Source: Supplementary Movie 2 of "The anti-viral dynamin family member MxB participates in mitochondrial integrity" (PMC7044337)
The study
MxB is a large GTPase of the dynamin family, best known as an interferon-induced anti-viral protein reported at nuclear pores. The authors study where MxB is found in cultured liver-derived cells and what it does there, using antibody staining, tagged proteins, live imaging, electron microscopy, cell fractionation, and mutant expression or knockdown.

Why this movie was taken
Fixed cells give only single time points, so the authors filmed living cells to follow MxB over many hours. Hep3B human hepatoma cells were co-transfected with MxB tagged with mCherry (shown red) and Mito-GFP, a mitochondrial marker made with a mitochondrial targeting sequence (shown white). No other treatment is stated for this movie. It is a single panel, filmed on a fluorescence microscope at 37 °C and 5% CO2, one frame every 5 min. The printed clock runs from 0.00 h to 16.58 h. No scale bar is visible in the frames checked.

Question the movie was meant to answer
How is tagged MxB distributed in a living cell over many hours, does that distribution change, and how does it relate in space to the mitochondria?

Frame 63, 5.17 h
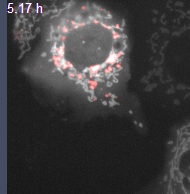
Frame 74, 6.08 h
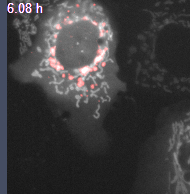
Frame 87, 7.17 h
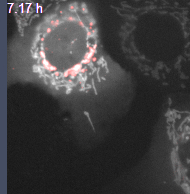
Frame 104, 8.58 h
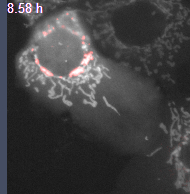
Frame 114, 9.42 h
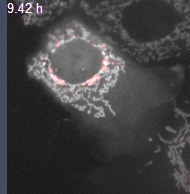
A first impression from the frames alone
Large MxB assemblies disappear over hours while the cell and its mitochondria stay intact. Seen: MxB foci build a perinuclear collar with bright area peaking at about 5 h. The collar falls to roughly a third by 9.9 h and a tenth by 11.8 h, leaving small foci to the end. The cell keeps spreading and Mito-GFP stays bright and tubular, so death or loss of the whole cell from focus does not explain it. Surviving bodies stay about as bright, which argues against simple bleaching. Established: dynamin-family GTPases self-assemble, and overexpressed aggregates often persist. Inference: these assemblies are reversible or actively cleared, by dissolution, GTP-driven disassembly, autophagy, proteasomal loss or falling expression.

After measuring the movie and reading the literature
MxB clumps form, then vanish, as already reported
In three filmed liver cancer cells, bright clumps of the antiviral protein MxB build up and then largely vanish over hours or less, which the source paper already shows and describes as the clumps dissolving.

The tests that would prove the mechanism could not be run: there are no z-stacks, bleaching controls, inhibitors or GTPase mutants among these movies. What can be said is that foci rise and fall in 3 of 3 filmed cells, chosen by the authors.

In the main cell, MxB-mCherry clumps grow from nothing to 790 px at 4.6 h, then fall to 33% of the smoothed peak at 9.9 h, 12% at 11.8 h and 8% at 13.3 h. Mitochondria stay sharp and tubular. The brightest pixels dim by about a fifth, too little to explain a tenfold loss of area. The first reader's observation stands.

Where the protein goes is not visible here. The red channel has a display floor, so cytosol away from clumps reads zero throughout, though Fig. 2b shows red haze in this cell at 5 min. Many clump pixels are saturated.

Movie 1 is the only one of the three where the diffuse pool can be read. Both of its rounds of foci end with spot signal falling while non-spot and total signal do not fall, at four threshold settings. The large round mostly goes within about 40 min. That favours dissolution over degradation. Measurements against a clean account: non-spot signal gains about three times what spots lose; total signal dips 14% while large foci exist; and the cytosolic rise shrinks to 52-57 with a wide filter. So release is the best reading for that cell, and only an analogy for the main cell, whose loss is far slower. Movie 3 repeats the loss, to about 5-7% of peak, but its cell partly leaves the view; a fixed threshold missed the fall there.

Outlying foci decline before those on the nuclear edge, partly by gathering there, but after 10 h no order remains. Cell area does not track the foci, though area shrinks about an hour after foci grow in Movie 1.

The paper already reports this. It says the puncta in these same cells appear to dissolve, leaving MxB diffuse, shows it in Fig. 2, and discusses why dissociation argues against denatured aggregates. Related MxA condensates dissolve and reform within minutes when tonicity changes. The reader's 'reversible or cleared' is therefore partly supported: reversibility is favoured, clearance is not excluded for the main cell, and GTP-driven disassembly is untested. Only numbers are new.

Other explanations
Probabilities are for the main route in the main cell.
1. Degradation or autophagic clearance, 17%. For: slow loss, no visible released pool. Against: diffuse red is hidden by the display floor; Movie 1 total rises as foci go. Not excluded in the main cell.
2. Falling expression or plasmid loss, 10%. For: transient transfection. Against: Movie 1 total is highest near the end, but that is another cell.
3. Leaving the focal plane or cell flattening, 8%. For: single plane; cell moves and spreads. Against: mitochondria near the nucleus stay sharp; 3 of 3 cells lose foci.
4. Bleaching, 3%. For: brightest pixels fall by about a fifth. Against: area falls about tenfold; Movie 1 total rises.
5. Merging, contributes but under 2% alone. From frame 58 to 86 edge red gains 101 px while outlying red loses 255 px, so at most part of the loss is gathering; summed red later falls to a tenth.
6. Cell shape or crowding as trigger (a cause, so not exclusive): undecided. Levels are uncorrelated (r = 0.03), but rates of change correlate at 0.62-0.63 with spots changing about 1 h before area shrinks. That order speaks against area driving the foci, and for some lagged link in 1 cell.

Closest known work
Nearest: PMC7044337 (opened), the source paper: same cell, same result, same reading. Left over: numbers only.
PMC9655878 (opened, selected passages): MxA condensates, including GFP-MxA in hepatoma cells, disassemble and reassemble within minutes on tonicity change. Same: an Mx-family GTPase moves reversibly between bodies and a diffuse pool. Differs: MxA not MxB, imposed trigger, minutes not hours.
PMC7939456, PMC7479153, PMC6264145, PMC6101944 (abstract openings only): murine Mx1 nuclear condensates; GFP-Drp1 disassembly-refractory puncta; MX2 and nucleoporins. Context only.

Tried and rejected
Closed mass balance in Movie 1: directions fit release at four settings, amounts do not close.
'Nuclear-edge patches last': seen by eye and with a simple radius, but a segmented edge shows no trend after 10 h; narrowed.
Cell area as driver: levels uncorrelated, but a lagged correlation of rates exists; left undecided.
Fixed red threshold in Movie 3: showed no net fall because diffuse red rises (peak at frame 195); a local-background spot measure shows the fall. The diffuse rise (about 8 to 21) is not used as proof of release because the cell and a neighbour move.
Diffuse red in the main movie: not measurable.

